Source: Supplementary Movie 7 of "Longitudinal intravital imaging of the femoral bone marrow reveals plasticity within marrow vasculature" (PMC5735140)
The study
The authors fix a small implant holding a gradient refractive index (GRIN) lens to the mouse femur, so that the deep marrow of a living mouse can be imaged by multi-photon microscopy repeatedly over weeks to months.

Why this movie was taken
It is a later session, day 38 after implantation, in a CD19:tdRFP mouse already filmed at day 30. B-lineage cells express the red protein tdRFP but are displayed in green. Qdots injected intravenously before imaging label the vasculature, displayed in red; some Qdots can leave the vessels into the tissue. One panel, a 3D view through a single GRIN lens glued into the implant (maximum field of view 280 µm across). Stacks were typically 70 µm deep with 6 µm steps, one every 30 s. The printed clock, read as min:s, runs from 0:00 to 14:30. Scale bar 50 µm; grid squares 20 µm.

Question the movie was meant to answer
What can be seen of B-lineage cells and blood vessels in the marrow at this later session, and how do they behave over several minutes?

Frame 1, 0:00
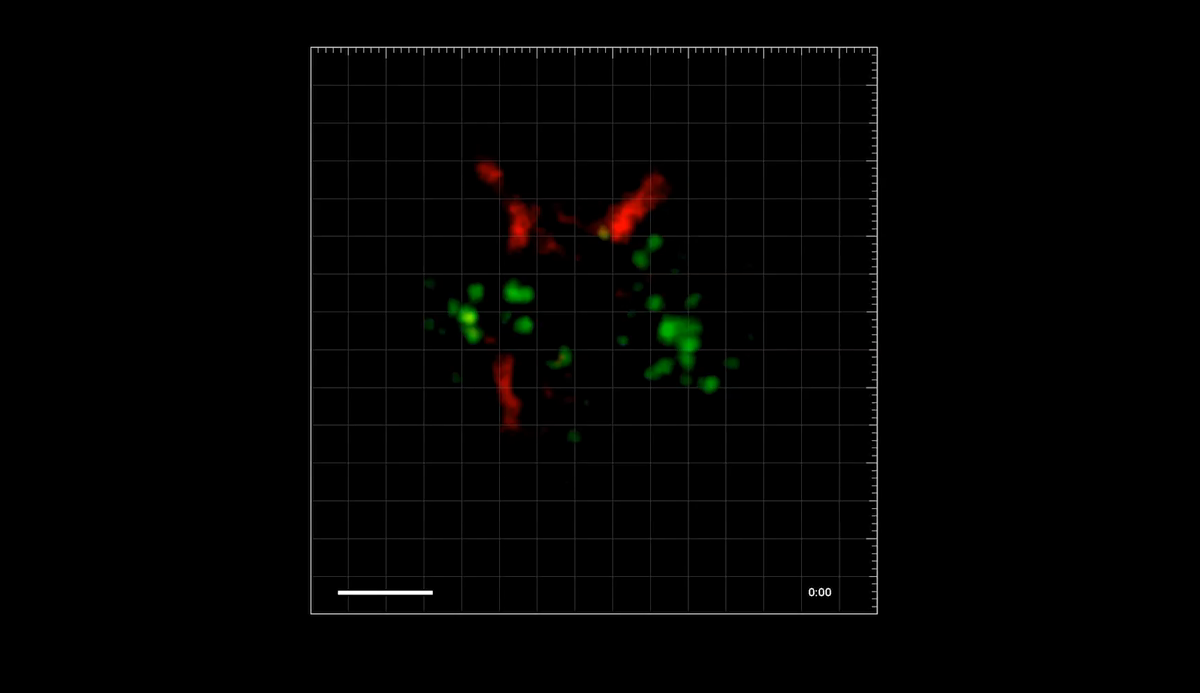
Femoral marrow is the tissue where B cells are made, and here blood vessels run among scattered and clustered B-lineage cells. In marrow generally, CD19 comes on at the pro-B stage. Stromal CXCL12 and VCAM-1 hold developing cells in place and IL-7 sustains them, and immature B cells then leave through thin-walled sinusoids while mature B cells and plasma cells home back in. tdRFP alone cannot separate these stages, and in CD19:tdRFP mice plasma cells keep it too (PMC11466647).

At day 38 the marrow under the lens still contains Qdot-filled vessels, in several segments about 8–11 µm wide. Most marrow vessels are sinusoids, but in calvarial marrow those measured 14–28 µm against 5–17 µm for arterioles and arteries (PMC7156750), so vessel type is open here. The gaps probably reflect vessels leaving the imaged depth or weak signal rather than broken vessels. About two dozen tdRFP cells, mostly rounded and 7–10 µm across, lie largely outside the vessels in two loose groups. The tight clumps could be sister cells or a shared niche, though cells at different depths may overlap in projection. A few cells coincide with Qdot signal, one beside a vessel end, suggesting contact, uptake of leaked Qdots or simple overlay.

The coming minutes will test which cells are anchored and which crawl or travel in blood.

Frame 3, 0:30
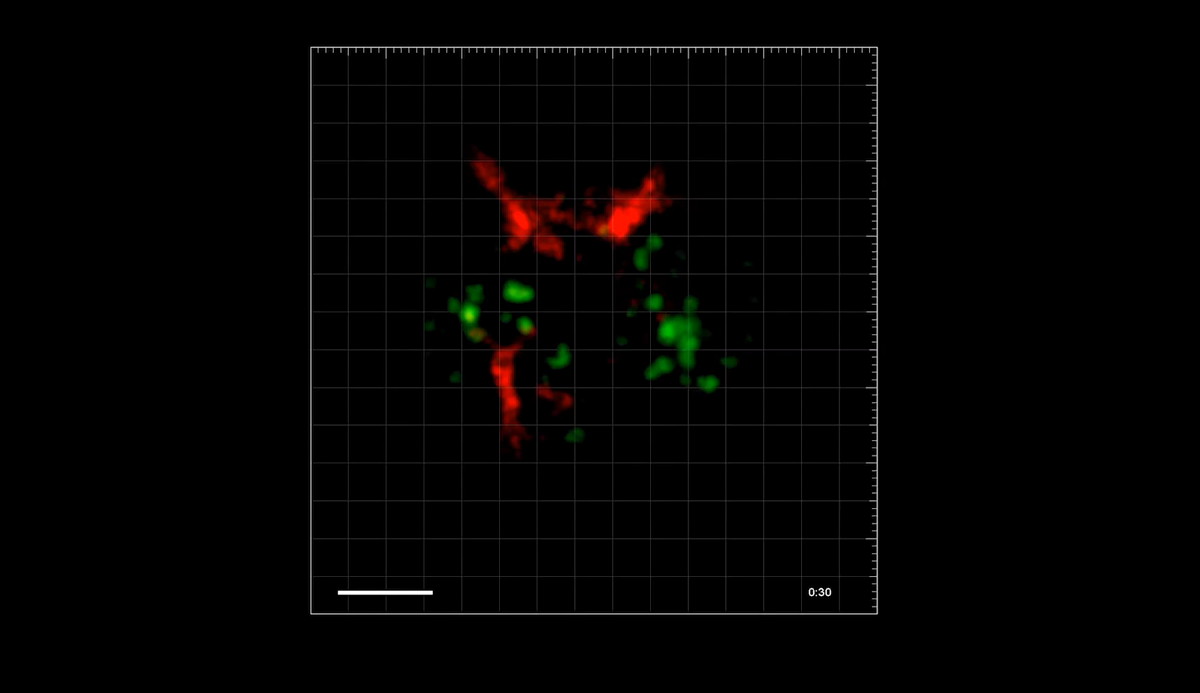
The marrow vessels carry more detectable Qdot than they did 30 s ago, and the network now looks connected. Patchy signal bridges the two upper vessels, the lower vessel ends in a fork, and a short segment appears beside it. This supports the earlier guess that the gaps were weak signal, since new vessels cannot grow in half a minute. Blood moves at about 0.2 mm/s even in slow marrow sinusoids (PMC7156750) and so crosses this field in a second or two; the rise may reflect uneven flow or more Qdot entering these branches. A small depth shift could contribute, but the tdRFP cells did not brighten in parallel. The ragged edges could include some leakage, which one time step cannot establish.

The B-lineage cells hold their positions, with only slight outline changes, as expected if most are retained in the parenchyma. Two cells meet the tips of the fork and overlap its Qdot signal, so they may lie against fine branches. The curved cell nearby lost its overlap, which argues against stable Qdot uptake there.

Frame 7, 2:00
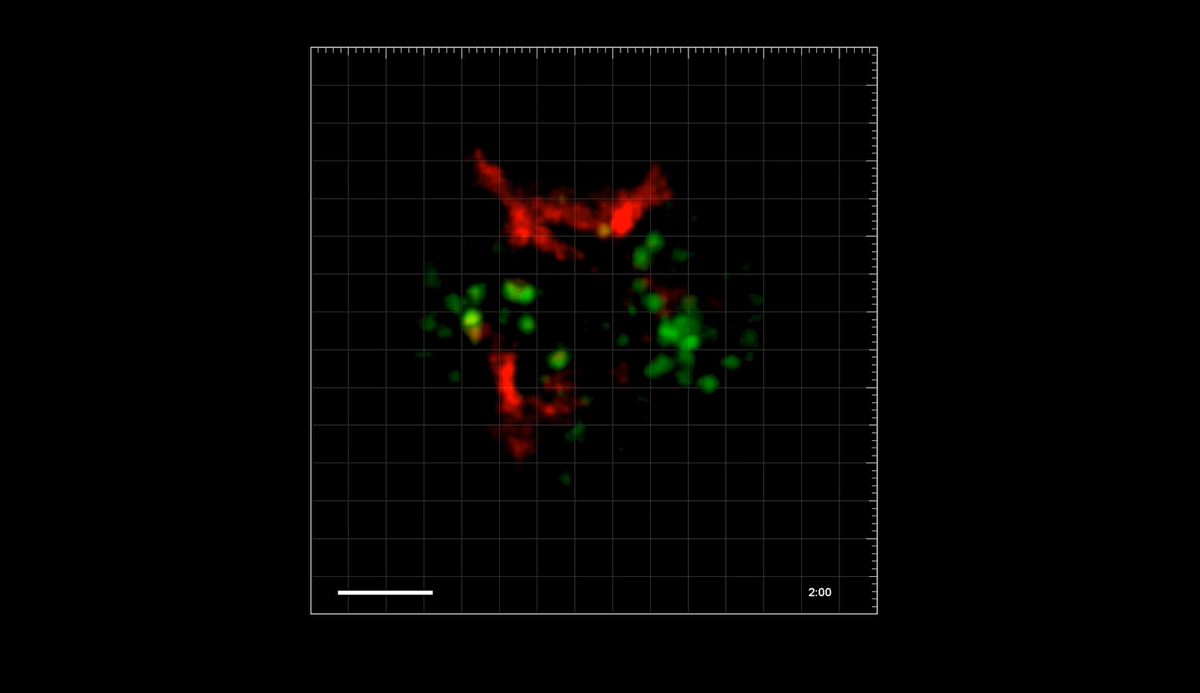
The vessels stay filled, and Qdot now occupies the connection between the two upper ones as a broad, continuous band, strengthening the case that they belong to one network. The lower vessel also appears joined to its side segment. Qdot signal did not climb steadily: it dipped near 1:30, then rose by 2:00. Uneven flow could do this, but faint tdRFP cells also became easier to see, so a shift in imaged depth may contribute. A new diffuse Qdot patch beside the larger B-lineage cluster could be a dim vessel or leaked Qdot.

Most B-lineage cells remain in place, consistent with retention by stroma. The cell against the right upper vessel keeps its position and Qdot overlap throughout, suggesting a perivascular contact. By 2:00 a tongue of Qdot reaches from the lower vessel's upper end toward the bright B-lineage cell, which could mark a fine branch. The curved cell rounds up between 1:30 and 2:00 with little displacement, perhaps reshaping its cortex or turning. The fork's right arm vanished and its cell lost overlap, so my earlier inference of a fine branch there is now weak.

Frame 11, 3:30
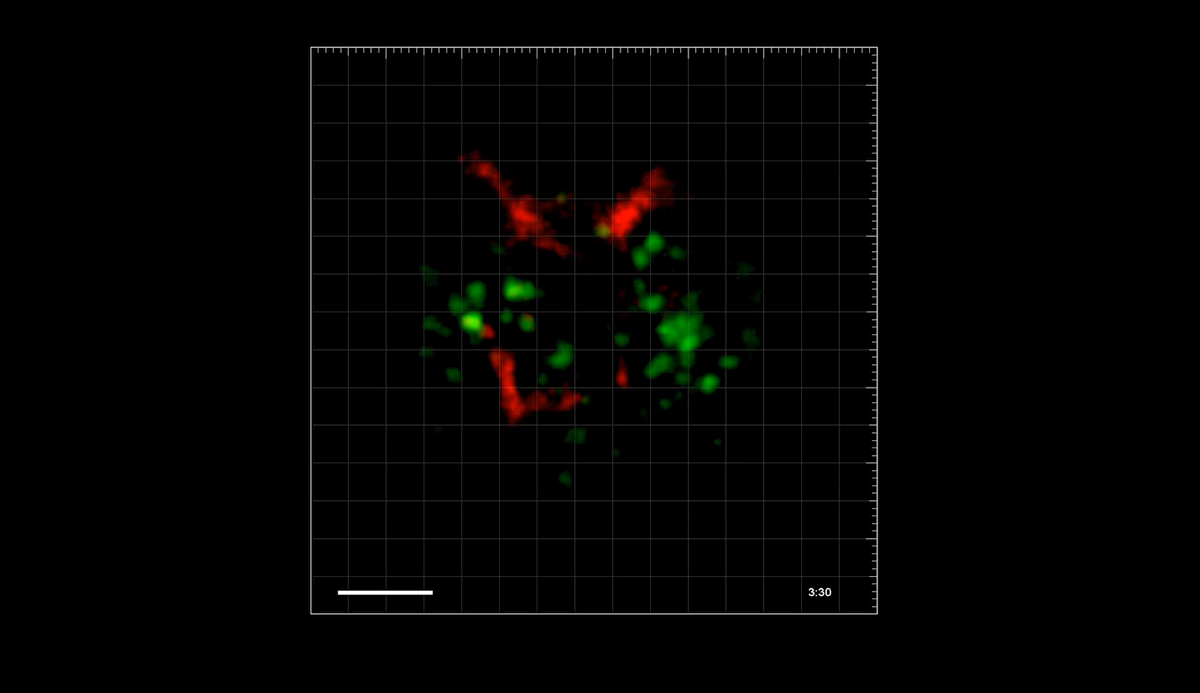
The vessels lose detectable Qdot selectively rather than emptying as a whole. The bridge between the upper vessels thins, partly recovers at 3:00, then almost disappears by 3:30, and the lower vessel's tail fades, while the main segments stay filled. Meanwhile the lower side branch sharpens into a narrow tube continuous with its parent. This is too fast and patchy for vessel regression. Stalled flow alone would leave Qdots trapped in the lumen, so changing plasma content, transient narrowing, variable detection or a small depth shift is more likely. The diffuse patch beside the larger B-lineage cluster almost vanishes after 3:00, which weakens the idea that it was stable leaked Qdot. By contrast, a short isolated Qdot streak between the side branch and that cluster, clear since 3:00, stays: a vessel passing through the imaged depth, or Qdot held by a macrophage, could make it.

The B-lineage cells mostly hold their places, still consistent with retention. The cell beside the right upper vessel keeps its Qdot overlap after the bridge fades, fitting contact with that vessel, although uptake remains possible. The formerly curved cell becomes irregular again but shifts only about 2–3 µm, so its rounding was brief. It is probably probing locally or turning, rather than migrating.

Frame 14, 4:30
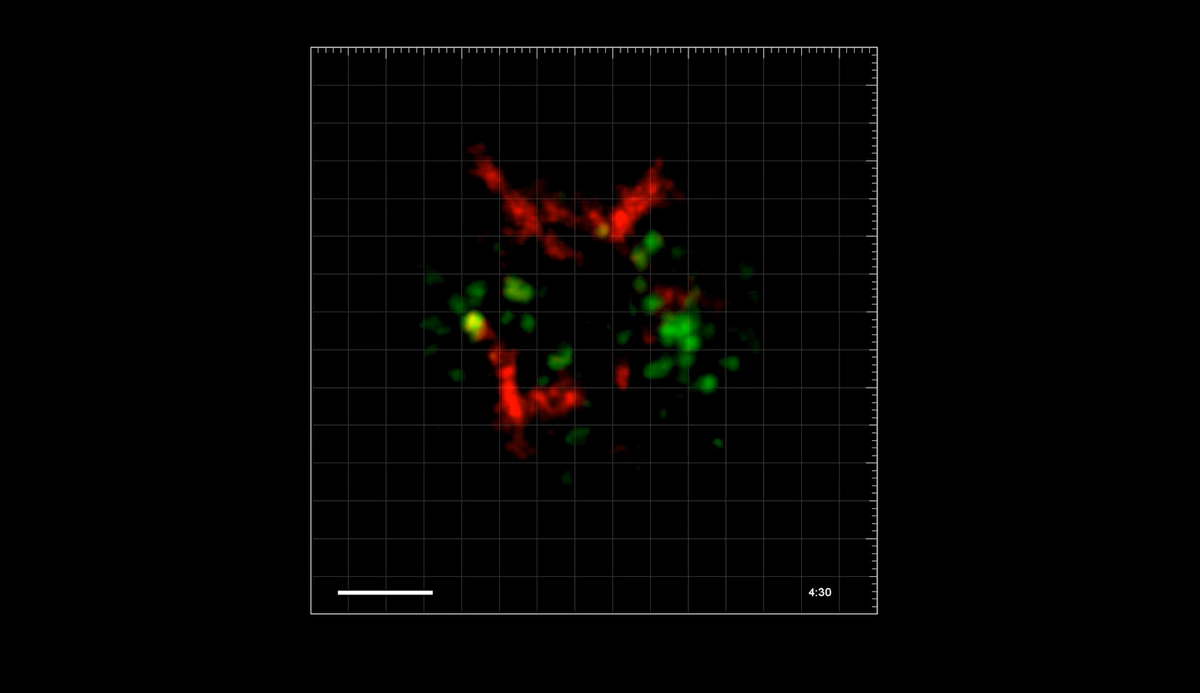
The vessel network regains detectable Qdot over this minute, at the same places where it had faded. The bridge between the upper vessels is back by 4:00, the lower vessel recovers its tail and its Qdot tongue reaches the bright B-lineage cell beyond its upper end, and its side branch broadens around small dark gaps, perhaps blood cells excluding Qdot or tissue between fine channels. Such repeated loss and return fits lasting vessels with changing plasma content or changing Qdot detection. Although a few faint tdRFP cells dim, the tdRFP cells as a whole keep nearly the same brightness, so a shift in imaged depth finds little support at this step.

The diffuse patch beside the larger cluster also returns and strengthens, so a dim vessel now seems likelier than stable leakage. The isolated streak nearer the side branch holds its place.

Several B-lineage cells gain Qdot overlap almost together, some away from obvious vessels. Simultaneous uptake is unlikely; projection or signal mixing is likelier, so overlap alone is weak evidence of contact. The cells otherwise hold position, still consistent with retention.

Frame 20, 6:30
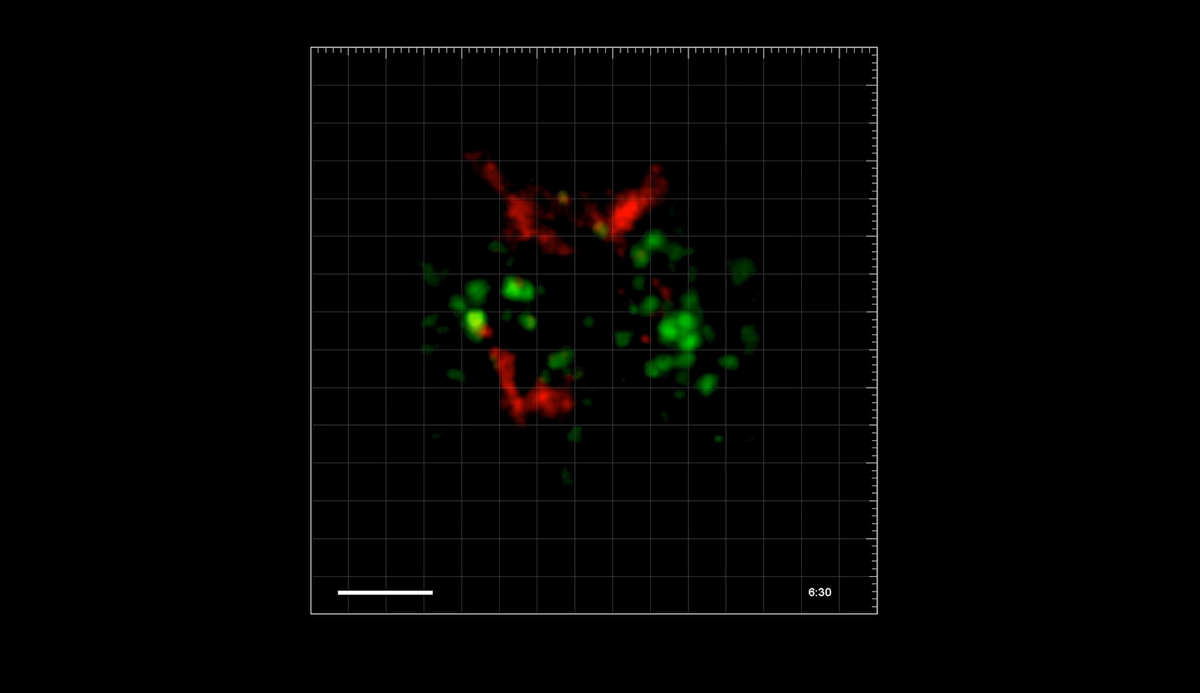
The B-lineage cells remain settled in the marrow: over these two minutes nearly every tdRFP cell that can be followed stays within a few micrometres of its place. Two minutes is a short test, because in tibial marrow B cells have a mean displacement rate of only about 0.5 µm/min (PMC11466647). The stillness excludes fast, directed crawling here and is compatible with cells being held by stroma or neighbours.

The vessels' main trunks stay filled, but finer parts fade at different times. The patch beside the larger cluster breaks up by 5:00, while the upper bridge and lower tail persist to 6:00, then the bridge thins and the tail is largely lost at 6:30. The isolated streak near the side branch, present for about three minutes, goes at the same step. tdRFP cells brighten at that last step, the peripheral ones most, so a depth shift now explains much of this late loss better than a change in flow.

A small tdRFP object with Qdot overlap, faint within the bridge earlier, stands out as the bridge fades. Its fixed position argues against free circulation; it may be perivascular or adherent to the wall.

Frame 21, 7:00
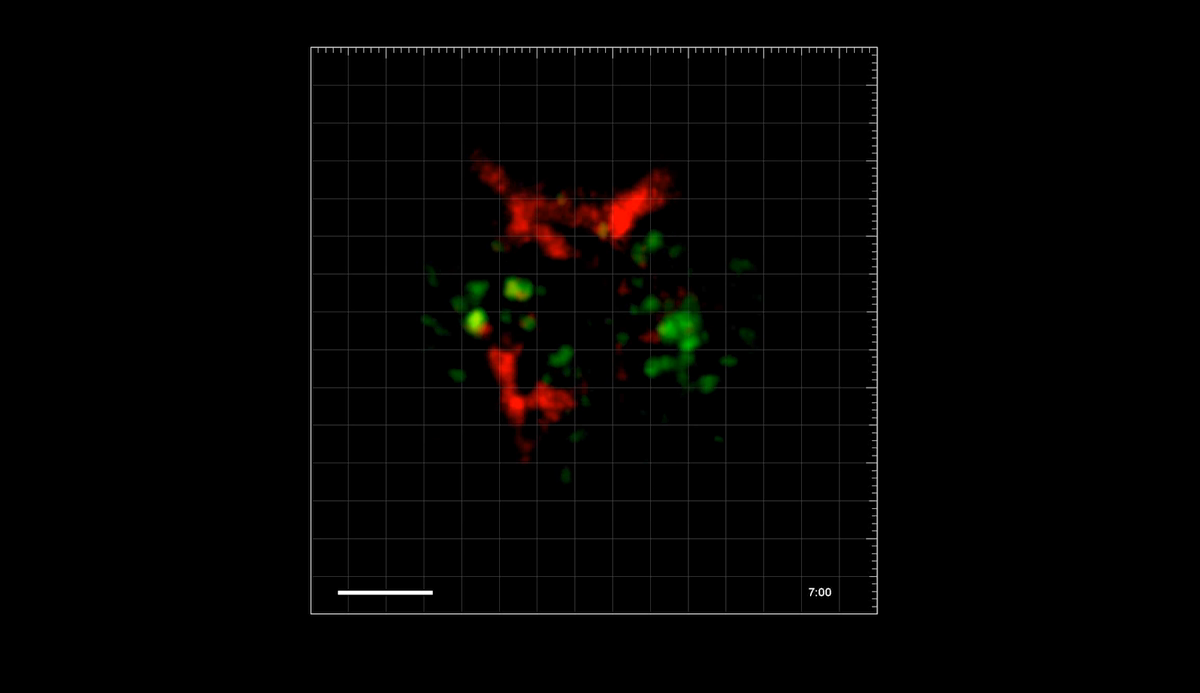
The vessels regain their finer connections within 30 s: Qdot again fills the bridge between the upper ones, and the lower vessel recovers its faint tail while its trunk brightens. The branches return along the same paths, so this is a lasting network with variable detection, not vessels closing and regrowing. Peripheral tdRFP cells dim at the same step, the reverse of 6:30, which strengthens the case for a depth shift, perhaps from slow tissue movement, though plasma flow may also vary. Qdot beside the larger B-lineage cluster remains only scattered flecks, some in new places, so my reading of a dim vessel there is less secure.

The B-lineage cells still hold their places. The small tdRFP object in the bridge stays put as Qdot refills around it, again arguing against free circulation. The central pair gains Qdot overlap away from any clear vessel; signal mixing is likely, though a Qdot-laden macrophage at another depth is possible.

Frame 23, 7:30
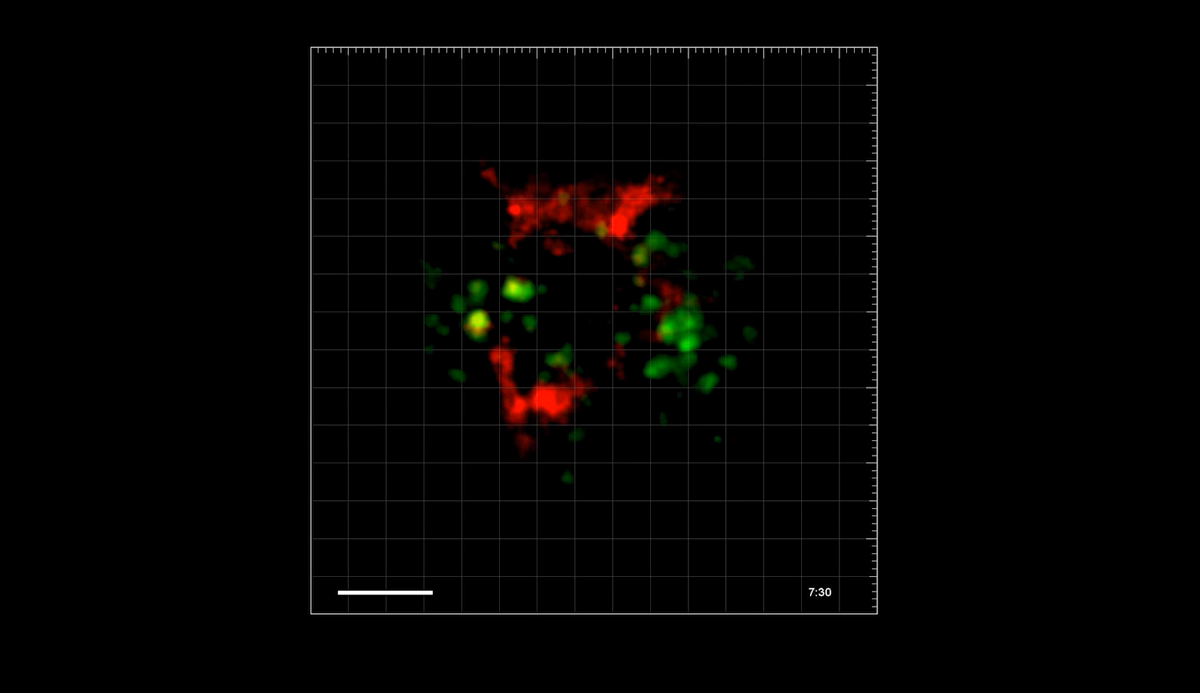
The vessel network now shows a redistribution of Qdot rather than a general gain or loss. The left upper vessel loses most of its outer end and descending arm within 30 s, while the bridge to its neighbour broadens around a small dark gap and the lower vessel's side branch brightens and reaches further toward the larger B-lineage cluster. Plasma or blood cells may be distributing unevenly among branches. However, many tdRFP cells on the cluster's side brighten at this step, by roughly 15–20% on average, while those on the opposite side change less. Both signals therefore gain on the same side, which favours a slight tilt of the tissue as part of the cause.

Qdot beside the larger B-lineage cluster gathers again into a short streak near its earlier site, which modestly revives the dim-vessel reading but could share the same cause.

The B-lineage cells, including the two small tdRFP objects in the bridge, stay essentially in place, consistent with retention. Qdot overlap fades on a small central cell but appears on others nearer the right upper vessel, again too quickly to indicate uptake.

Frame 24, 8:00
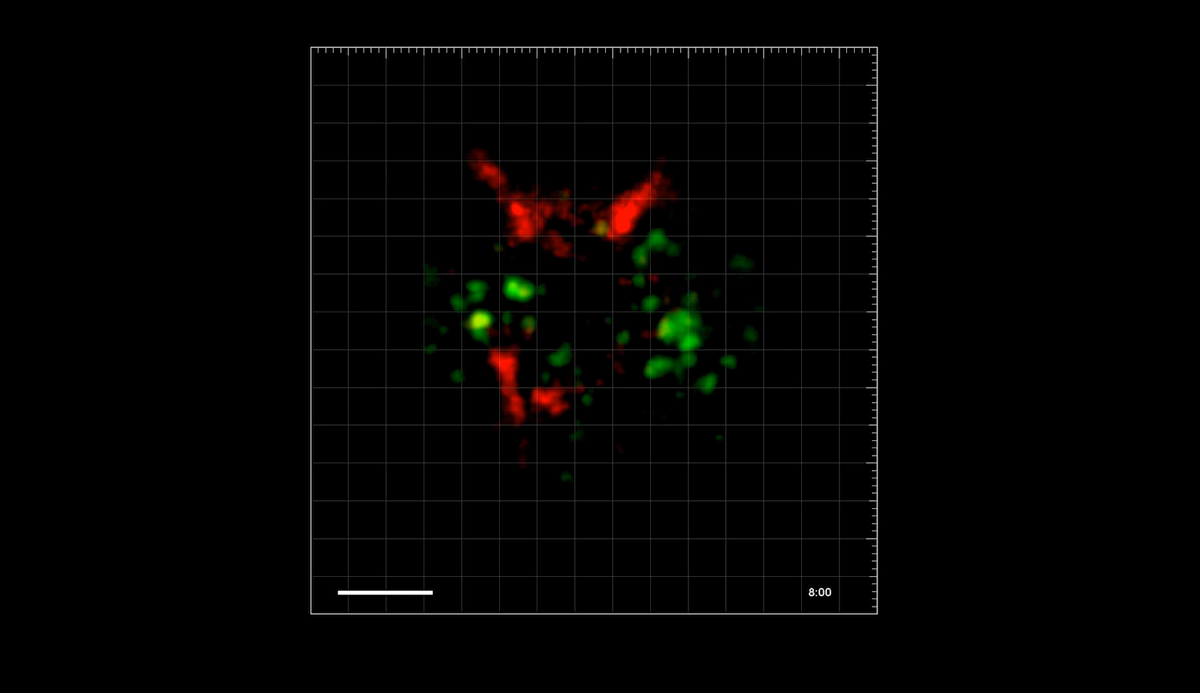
The vessel network largely reverses its last redistribution. Qdot again fills the outer arm of the left upper vessel as one continuous tube, while the bridge thins to fragments and the lower side branch shrinks and separates from its trunk. The trunk itself stays filled and so does the right upper vessel. Branches trading signal in 30 s, then trading back, cannot be remodelling. Uneven filling by plasma and blood cells or a slight tissue tilt could each do it; because most tdRFP cells keep similar brightness, a uniform depth shift fits poorly.

The Qdot streak beside the larger B-lineage cluster breaks into flecks, so its return at 7:30 was too brief to support a dim vessel, and that site remains unresolved.

The B-lineage cells hold their places, consistent with retention. The Qdot tongue that linked the lower vessel's upper end to the bright B-lineage cell from 2:00 to 7:00 has faded, so that cell no longer has visible Qdot between it and the vessel. Cells just beyond the right upper vessel's lower end lose most of their Qdot overlap without moving, whereas the small tdRFP object at that vessel's edge keeps both its overlap and its position, making it the stronger candidate for wall contact.

